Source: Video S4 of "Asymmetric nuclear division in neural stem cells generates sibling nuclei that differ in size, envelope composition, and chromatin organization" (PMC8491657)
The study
The authors film neuroblasts (neural stem cells) from Drosophila larval brains, which divide into a large self-renewing neuroblast and a smaller ganglion mother cell, and ask what happens to the nuclear compartment and its envelope during division.

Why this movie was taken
It is part of the basic description of division in neuroblasts without RNAi or drug treatment. The neuroblast expresses RpS13::GFP, a tagged ribosomal subunit used as a cytoplasmic marker, and Cherry::Jupiter, a microtubule-binding spindle marker. Left panel: RpS13::GFP (white). Middle panel: Cherry::Jupiter (white). Right panel: merge, RpS13::GFP in blue (it looks cyan) and Cherry::Jupiter in red. Neighbouring cells are also in view. Live imaging in this study used spinning disc confocal microscopy. The printed clock is relative to anaphase onset (time zero) and runs from -00:20:28 to 00:42:31, read here as h:min:s; 41 frames, so about 1.5 min apart on average. Scale bar 5 µm.

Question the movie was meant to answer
How is the cytoplasmic marker distributed between cytoplasm and nuclear compartment over the course of division, and does this change?

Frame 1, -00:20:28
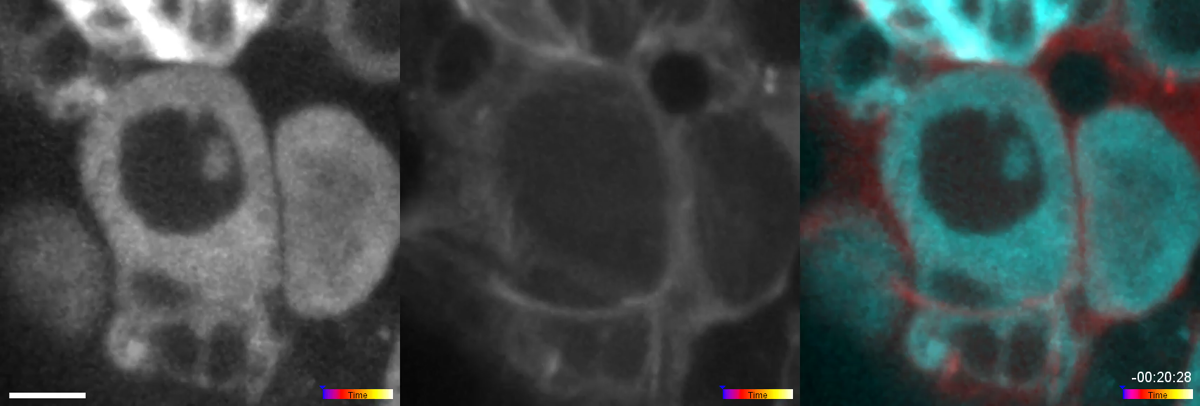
The large neuroblast at the centre is still before mitosis, and its nuclear envelope is keeping ribosomes out of the nucleus. RpS13::GFP fills the cytoplasm and stops sharply at a big, round, dark nucleus. The exception is a patch inside it, almost certainly the nucleolus, where ribosomal proteins are imported and built into new subunits. That the patch persists suggests ribosome production has not yet been shut down for division. A small notch dents the nucleus on the side away from the small cells; it may be where the apical centrosome presses in, though no aster is resolved there.

Cherry::Jupiter shows no spindle, only weak microtubule signal along cell borders and in the surrounding tissue. The small cells with dark nuclei against one end of the neuroblast are probably earlier progeny, which would make that the basal side. The adjacent large cell has only a faintly darker centre, so it may be mitotic or cut outside its nucleus.

Fully assembled ribosomes are too large to diffuse through nuclear pores, so RpS13::GFP reports how well the compartment is sealed. In open mitosis the barrier is lost; in closed mitosis it holds. The movie will test when ribosomes enter this space, how completely, and when daughter nuclei exclude them again.

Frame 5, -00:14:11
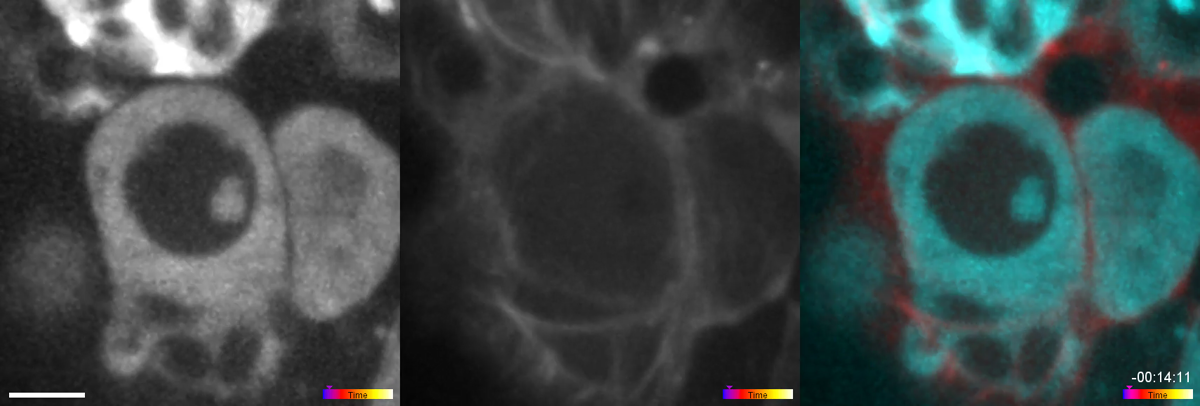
The neuroblast's nuclear envelope still keeps ribosomes out about 14 min before anaphase: RpS13::GFP stops as sharply as before at the nuclear edge, and the nucleoplasm stays at about a fifth of the cytoplasmic level. What changed is the nucleus's shape. Its apical side first became more deeply indented and angular, then smoothed into a nearly round outline. At -17:20, when the indentation was deepest, a short Cherry::Jupiter bundle lay in the cytoplasm along the flattened apical flank, and fibres still ran past that flank at -15:45. Microtubules may therefore have been pressing on a flexible envelope, although no aster or centrosome is resolved and the marker cannot show force. A slight focus shift probably contributes, since the nucleolus faded briefly at the same time.

The nucleolus is again a distinct, compact body, so it has not disassembled. With no spindle, the cell is in late interphase or early prophase.

In the adjacent large cell, the faintly darker centre now has two weak zones. With no spindle resolved there, a grazing slice over an interphase nucleus is the simplest reading.

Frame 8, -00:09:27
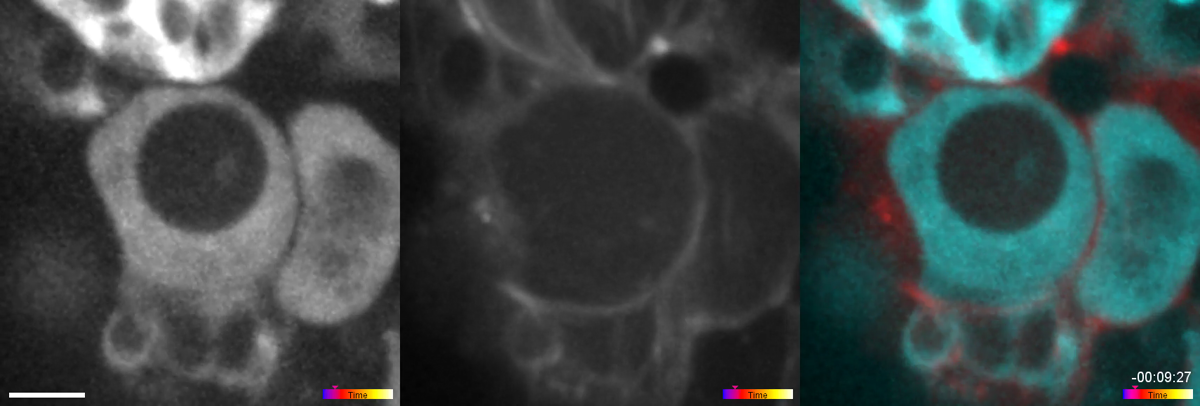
The neuroblast may be approaching prophase, but its nuclear envelope remains sealed. RpS13::GFP in the nucleolus dims from about -12:36, and by -9:27 only a faint ghost is in view. In other animal cells, rising CDK1 activity stops rRNA transcription and disperses nucleolar components, which could explain a real loss. The nucleolus faded almost as far at -17:20 and then recovered fully, however, so a slice that misses its centre could produce the same drop, and disassembly is not yet established.

The nucleoplasm does not brighten, so any protein released from the nucleolus must be diluted or exported, and ribosomes are not leaking in from the cytoplasm: the exclusion boundary is as sharp as before. The nucleus first became angular again, then almost perfectly round without swelling, perhaps as microtubules or condensing chromatin released their pull on the envelope. Cherry::Jupiter still shows no spindle.

In the adjacent large cell, one of the two zones is now darker and better defined. Without a spindle, a nucleus drifting toward the focal plane is likelier than a mitotic event.

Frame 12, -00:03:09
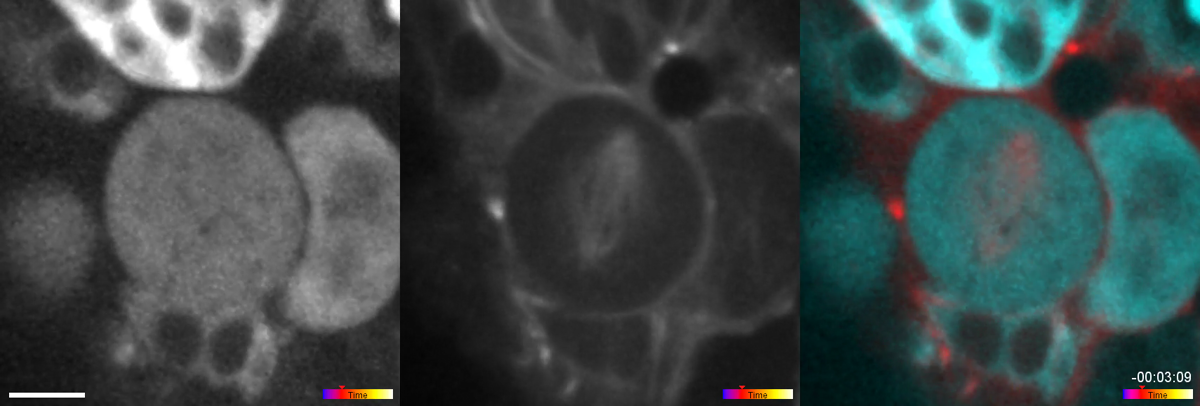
The neuroblast has lost its nuclear barrier to ribosomes and built a mitotic spindle, but the envelope became permeable in steps. By -4:44 diffuse Cherry::Jupiter had become slightly more concentrated in the nucleus than in the cytoplasm, reversing the earlier balance, while RpS13::GFP was still clearly excluded. Single proteins were probably passing or being retained before particles as large as ribosomes could enter. The nuclear edge had also become softer and less round on the basal side, and a small nucleolar remnant persisted.

By -3:09 RpS13::GFP fills the former nucleus almost evenly, and the cytoplasm has dimmed by roughly a fifth, about what mixing the same ribosomes into that extra volume predicts. Entry within one frame interval suggests large openings, probably after mitotic kinases dismantled nuclear pores, but this marker cannot show whether envelope membrane or lamina remains. Other work describes neuroblast mitosis as semi-closed, with nuclear envelope proteins kept around the spindle (PMC9485224).

Over the same interval, Cherry::Jupiter resolves into a tapered bipolar spindle, tilted about 18° from the apical-basal axis, placing the cell in prometaphase or metaphase. Ribosomes show little exclusion from it. The cell had already rounded up, probably through rising cortical tension.

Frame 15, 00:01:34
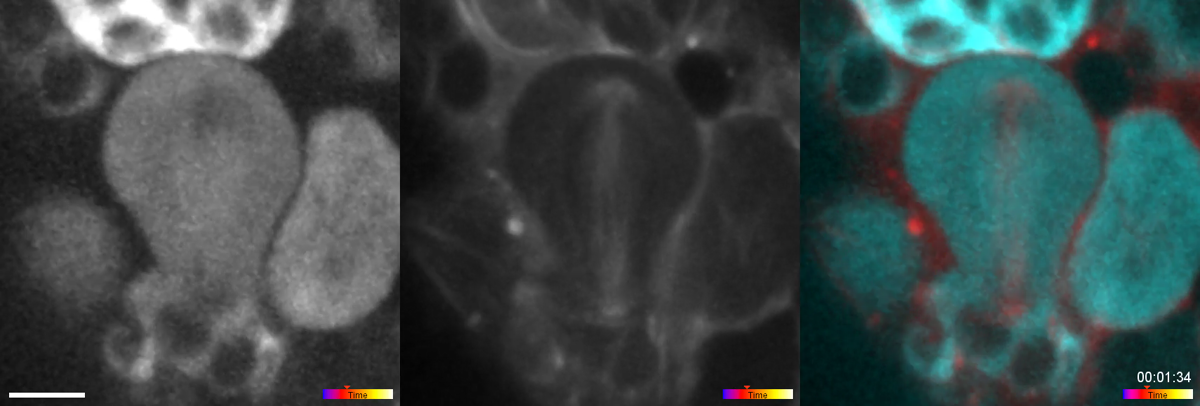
The neuroblast has moved from metaphase into anaphase and begun dividing asymmetrically, with ribosomes still free to enter the former nuclear space. At -1:35, small RpS13::GFP-poor patches crossed the spindle equator, probably chromosomes on the metaphase plate, too dense for ribosomes to enter. By 1:34 that line is gone and a diffuse dark zone lies just below the apical pole, most likely the apical chromatids; the basal set is not resolved. Its blurred edge suggests exclusion by compact chromatin rather than a resealed envelope, though a spindle-pole matrix could contribute.

The Cherry::Jupiter spindle lengthened and swung toward the apical-basal axis, tilted back slightly at 0:00, then elongated into a thin central bundle as kinetochore fibres apparently shortened. The cell became pear-shaped, narrowing basally where a small ganglion mother cell would form. Basally biased cortical myosin probably drives this: in other neuroblasts, myosin clears from the apical cortex first after anaphase onset and gathers at the basally shifted furrow (PMC5680339).

The adjacent large cell's two dark zones fade, and it shows no spindle while its neighbour's is sharply resolved, which fits an interphase nucleus lying mostly outside the plane.

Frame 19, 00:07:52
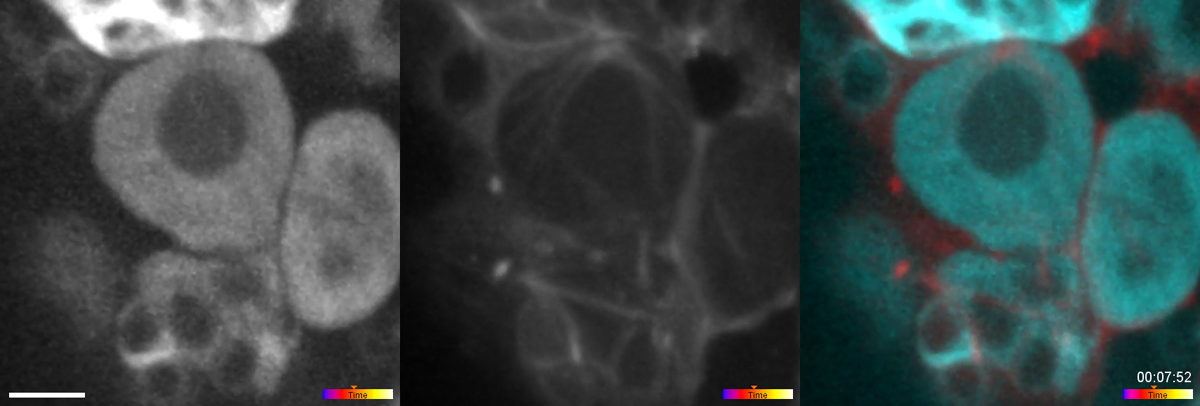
The neuroblast has finished furrowing and is rebuilding a nucleus that excludes ribosomes. At 3:09 its cytoplasm narrowed to a thin neck around a bundled Cherry::Jupiter central spindle. By 4:43 the large and small daughters looked separated, joined by a compact midbody-like bundle that then faded; final abscission cannot be judged.

The apical nuclear region began as a blurred RpS13::GFP-poor zone about 3 µm across at 3:09, probably mostly compact chromatin. It moved away from the apical pole until 6:18, then expanded back toward it, growing from about 3.8 to 6.2 µm between 4:43 and 7:52 and ending round and sharply bounded. A growing compartment that becomes steadily poorer in ribosomes suggests a sealed envelope expanding by import and membrane addition, not chromatin exclusion alone. Exclusion is still incomplete: the nucleoplasm holds about half the cytoplasmic level, perhaps ribosomes trapped at closure or out-of-focus cytoplasm. A brighter inclusion at 6:18 may be trapped cytoplasm; it is gone at 7:52. No nucleolus has clearly returned.

Apical microtubules first capped the nucleus, then splayed around it, and may have positioned it. Beside the basal end of the midbody bundle, the ganglion mother cell shows a ribosome-poor zone at 4:43 that is round and about 2.4 µm wide at 6:18, probably its nucleus, then less distinct at 7:52.

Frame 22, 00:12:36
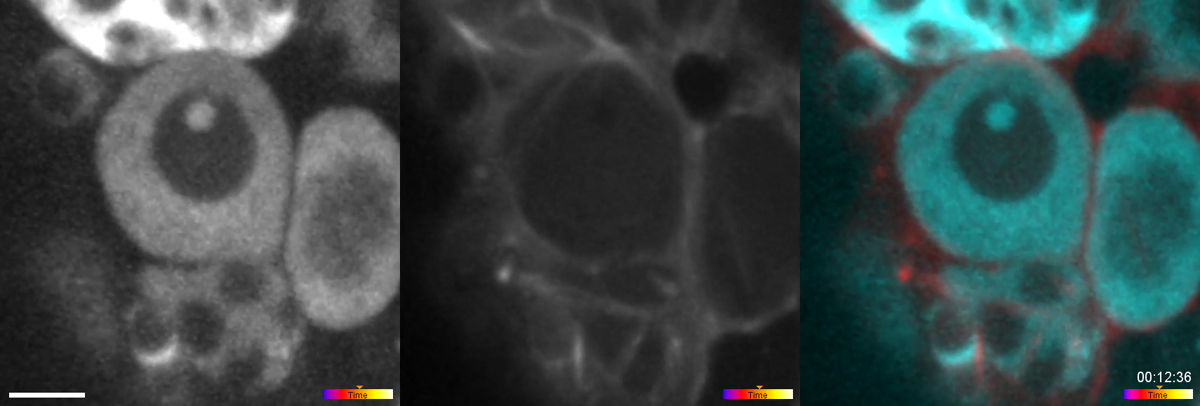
The neuroblast's new nucleus is now working as an importing compartment and has restarted its nucleolus. At 9:27 RpS13::GFP shows at most a faint spot in the nucleus; by 11:01 a compact body has formed near the apical edge, and by 12:36 it is larger and brighter than the cytoplasm. With the nucleoplasm still dark around it, this concentration is best explained by newly imported RpS13 assembling on rRNA as Pol I transcription resumes, although retained pre-ribosomal material could contribute. A weaker second focus at 11:01 is gone by 12:36; it may have fused with the main body or left the focal plane.

The nucleus keeps enlarging, but slowly, to about 6.8 µm, while its nucleoplasm falls from about half to a third of the cytoplasmic RpS13::GFP level, so exclusion is still improving. Apical Cherry::Jupiter fibres thin out as the cell rounds up from its teardrop shape, consistent with a return to interphase. Just basal to it, the probable ganglion mother cell again shows a clear round ribosome-poor nucleus from 9:27, about 2.6 µm wide and hardly growing, so the sibling nuclei are taking different paths in size.

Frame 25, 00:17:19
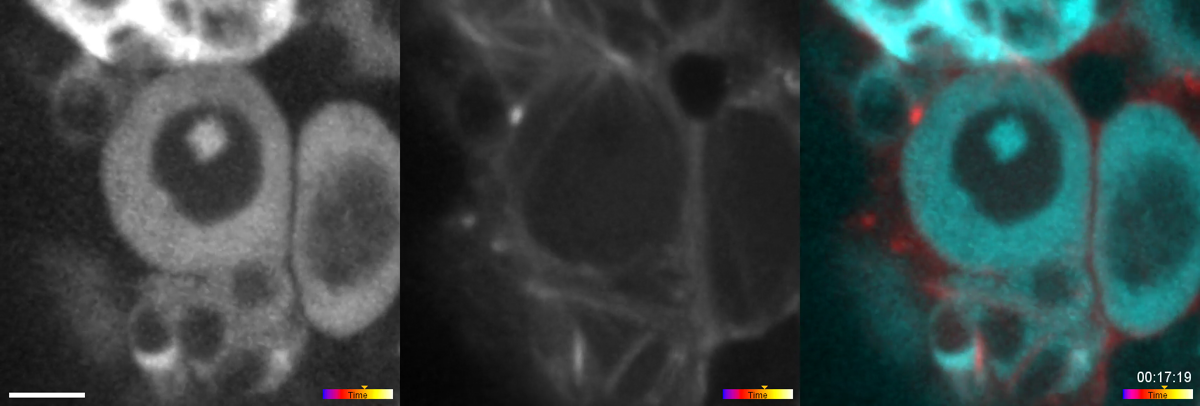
The neuroblast is rebuilding its ribosome-making capacity behind a sealed nuclear envelope. RpS13::GFP in the nucleolus spreads from a small round body into a wider, angular one that stays brighter than the cytoplasm. Rising rRNA synthesis recruiting imported ribosomal proteins would explain this, probably supplying the growth needed before the next division. The surrounding nucleoplasm stays dark, so ribosomes are not leaking back in.

The nucleus expands only modestly, consistent with continued import, but its outline becomes less regular. A shallow indentation appears on one flank at 14:10 and persists, lying nearer the basal side by 17:19. Cytoskeletal force, chromatin tethers or uneven envelope growth could cause it; its shift may reflect nuclear rotation. No Cherry::Jupiter bundle is resolved at the dent. Faint fibres still fan from the apical side around the nucleus, while the bright, changing Jupiter foci lie outside the neuroblast, probably in neighbouring cells.

The probable ganglion mother cell keeps its small ribosome-poor nucleus.

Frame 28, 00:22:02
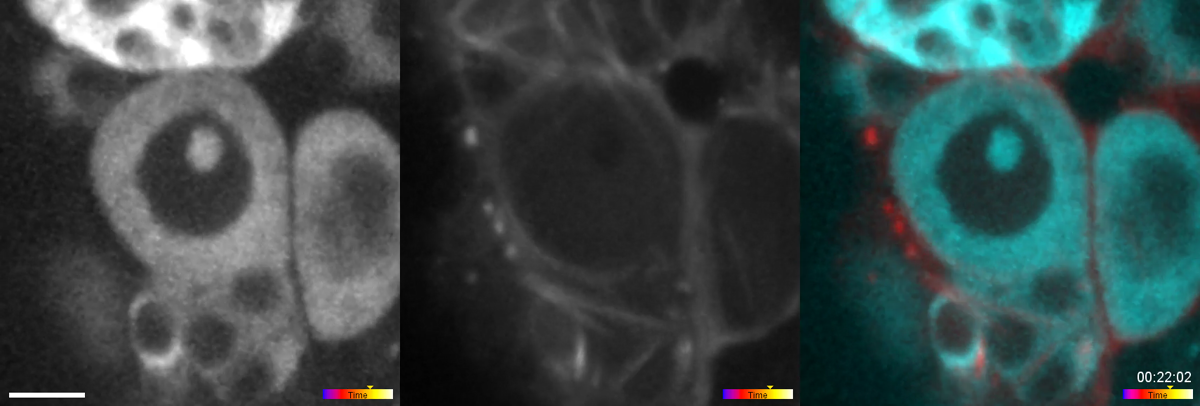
The neuroblast has settled into an interphase-like state, with its nucleus holding the ribosome barrier and its nucleolus active-looking. The RpS13::GFP boundary stays sharp and the nucleoplasm dark, so exclusion is stable. The nucleus is only slightly larger at most, suggesting that the fast post-mitotic growth by import has largely levelled off.

The nucleolus goes from angular to a smoother oval, without clear growth. Liquid-like nucleoli often round up in other cells, although a different focal slice could also explain this. It shows as a faint gap in the diffuse Cherry::Jupiter signal, which otherwise differs little between nucleus and cytoplasm. Unbound Jupiter therefore probably enters the nucleus but not the dense nucleolus, so the barrier looks selective.

The flank dent flattens by 18:53, then shallow irregularities come and go, favouring a flexible envelope over a fixed indentation.

The adjacent cell keeps a diffuse darker centre without a spindle, as expected for an interphase nucleus that lies partly out of focus.

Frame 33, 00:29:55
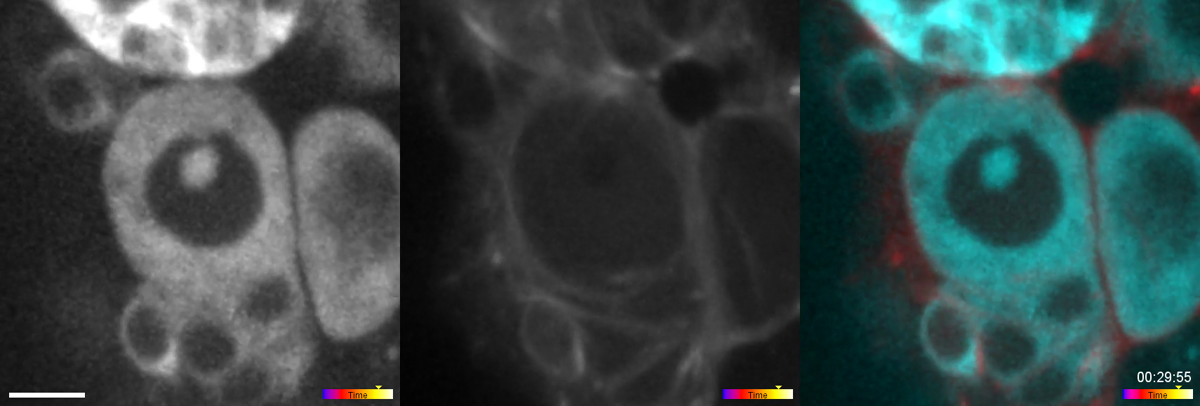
The neuroblast's nucleus holds its ribosome barrier through this interval while its envelope is being deformed from the apical side. RpS13::GFP stays sharply excluded and the nucleolus remains compact and bright, with no clear growth, so the interphase state persists.

The envelope is not rigid: a shallow dent on one flank persists to 25:11, the outline turns angular at 26:46, and by 28:20 that flank is smoother while a new apical notch forms just above the nucleolus and remains at 29:55. Cherry::Jupiter meanwhile concentrates at the apical cortex, with faint fibres converging there around 26:46, roughly in line with the notch. Interphase neuroblasts are known to keep an active apical centrosome, so its microtubules may be pushing on the nucleus. This partly revives my first centrosome reading, though the signal could belong to the bordering cell, and a small neighbour coming into focus shows that the tissue or focal plane has shifted slightly.

The basal progeny keep ribosome-poor nuclei.

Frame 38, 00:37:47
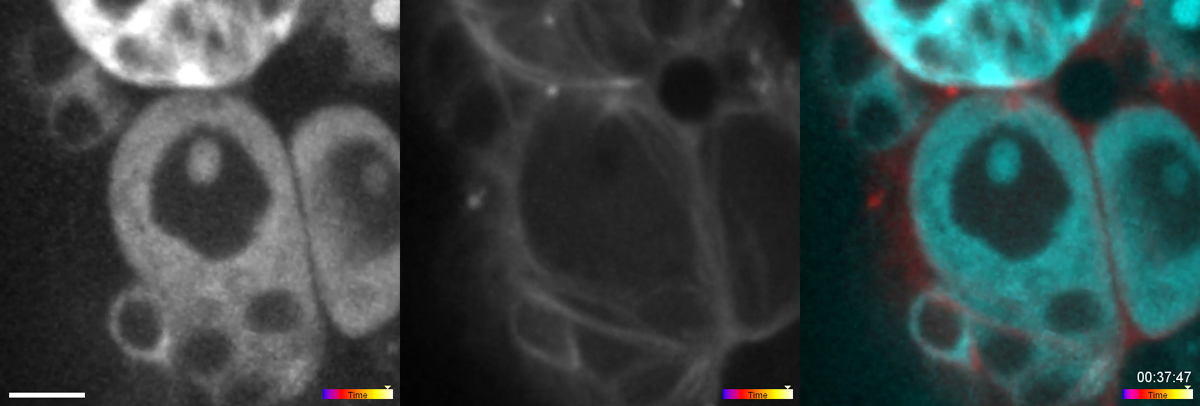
The neuroblast's nucleus keeps its ribosome barrier while its envelope is reshaped toward the apical side, where a microtubule array is now better resolved. At 31:29 Cherry::Jupiter fibres fan from an apical focus down both sides of the nucleus, and fibres still converge there at 37:47. This strengthens the apical centrosome reading, since interphase neuroblasts keep an active centrosome tethered to the apical cortex (PMC7433902), although the bordering cell may add signal.

The apical notch beside the nucleolus weakens, deepens at 34:38, then gives way to a tapered nuclear end reaching toward the focus. Microtubules may first push on the envelope and then pull it, probably through motors, but the marker cannot show force. The nucleus changes outline with little net change in size or length. The nucleolus becomes a narrower oval and dims modestly, by about 15%, while the cytoplasm does not. With no spindle and no loss of exclusion, this is more likely a different slice or lower RpS13 loading than prophase disassembly.

In the adjacent cell, a nucleolus-like body emerges inside the darker centre from 34:38, as an interphase nucleus comes into focus; the same focal drift could contribute to the neuroblast's shape change.

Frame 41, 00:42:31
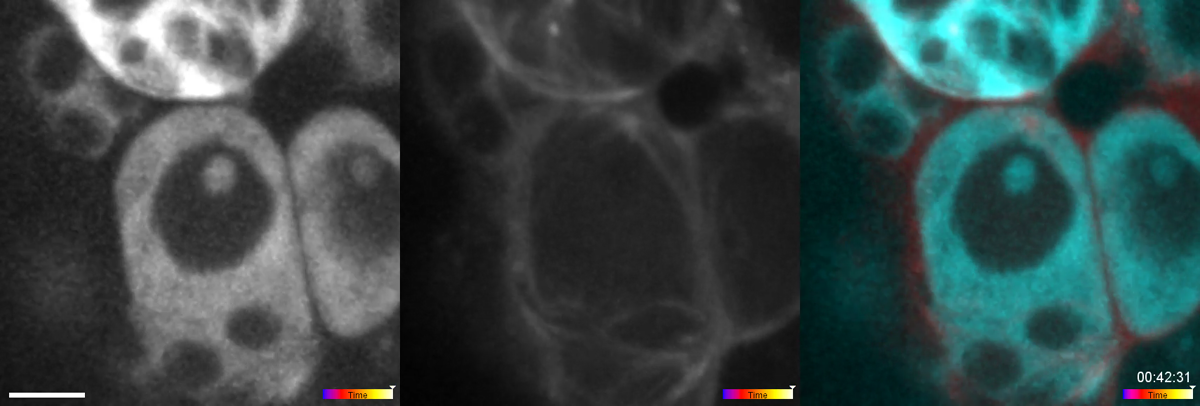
The neuroblast ends the movie in interphase, with a nucleus that still excludes ribosomes and no sign of a second mitosis. RpS13::GFP stops sharply at the envelope, the nucleoplasm stays dark, and Cherry::Jupiter shows no spindle, only a compact focus just under the apical cortex with fibres running from it along the nuclear flank, probably the apical centrosome and its microtubules.

The envelope stays pliable. The basal dents and taper shift, a small flank notch is clear at 40:56, and by 42:31 the outline is smoother but egg-shaped. Changing microtubule or chromatin forces could do this, but one small basal progeny cell leaves view over the same interval, so a change of focal plane probably contributes. That also limits what I can read into the nucleolus, which turns from oval to smaller and rounder but stays brighter than the cytoplasm.

Over the whole division, the barrier to ribosomes failed abruptly between -4:44 and -3:09. A sharply bounded nucleus was back by 7:52, but its RpS13::GFP level kept falling, from about half to about a quarter of the cytoplasmic level, until roughly 17 to 22 min. Exclusion is therefore lost quickly and regained gradually, although RpS13::GFP cannot show how much envelope membrane persisted meanwhile.

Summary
A neural stem cell separates ribosome assembly from translation with a nuclear envelope that lets small proteins such as RpS13 in by import but keeps assembled ribosomes out. Until -4:44 the neuroblast held this barrier, with RpS13::GFP confined to the cytoplasm and to a nucleolus that shrank before mitosis. The envelope was already changing by then: diffuse Cherry::Jupiter had become slightly enriched in the nucleus while ribosomes stayed out. By -3:09 the barrier to ribosomes had failed: they filled the former nucleus, diluting the cytoplasm by roughly a fifth, and a bipolar spindle occupied it. During metaphase and early anaphase, only small ribosome-poor areas remained, probably compact chromatin. The spindle swung toward the apical-basal axis, and the cell furrowed asymmetrically (about 1:34 to 4:43) into a large neuroblast and a probable small ganglion mother cell. Between 4:43 and 7:52 the neuroblast's ribosome-poor compartment grew from about 3.8 to 6.2 µm and became sharply bounded, probably by sealing the envelope and expanding it through import. A nucleolus returned by 11:01 to 12:36. Nuclear growth then slowed, and the cell stayed in interphase to 42:31, while its pliable envelope kept changing shape.

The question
The movie answers this clearly for the neuroblast. RpS13::GFP is cytoplasmic and nucleolar before mitosis (-20:28 to -4:44), with about a fifth of the cytoplasmic level in the nucleoplasm. It spreads almost evenly through the cell at -3:09. Exclusion returns gradually: the nucleoplasm is at about half the cytoplasmic level in a sharply bounded nucleus at 7:52, a third at 12:36, and about a quarter from roughly 17 to 22 min onward. The change is therefore large and transient, with fast loss and slow recovery. The exact closing time is uncertain, because around 1:34 to 4:43 chromatin exclusion cannot be separated from early resealing; in another neuroblast of this study with a membrane marker, a round enclosed nucleus is present by about 4 min. The probable ganglion mother cell shows a ribosome-poor zone from 4:43, round at 6:18 and clear again from 9:27. Loss of exclusion shows only that the barrier became leaky to ribosomes: in that other neuroblast a continuous membrane still surrounds the spindle into anaphase.

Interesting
1. Permeability may change in steps: Jupiter gathers in the nucleus at -4:44, one frame before ribosomes enter, and in another neuroblast of this study a nuclear reporter leaks out over several minutes before the spindle forms. Pores may loosen before larger openings appear. I am moderately sure, as Jupiter could instead be retained by binding partners. Test with inert tracers of graded size in one cell.

2. The two daughters rebuild nuclei of different sizes. The neuroblast's grows from about 3.8 µm at 4:43 to 7.5 µm at 22:02, while its probable sibling's stays at 2 to 3 µm, so it ends about 2.6 times as wide. Unequal cytoplasm, import or membrane supply could set this. I am moderately sure, since this is a single plane and the sibling's identity is inferred. Test with 3D imaging of lamin and an import reporter, and after making division symmetric.

3. The nucleolus keeps a remnant until the last frame before ribosomes enter (-4:44), and re-forms as one main body near the apical nuclear edge. Final disassembly may be coupled to barrier loss, and the rDNA may be polarised there. My confidence is low to moderate because focus varied. Test with fibrillarin and rDNA markers in fast z-stacks.

4. The interphase envelope dents and tapers toward an apical microtubule focus (28:20 to 37:47), and a microtubule bundle lay along an indented flank at -17:20. Microtubules may push or pull it. I am unsure, because focal drift contributes. Test with a centrosome marker, microtubule depolymerisation and dynein depletion.

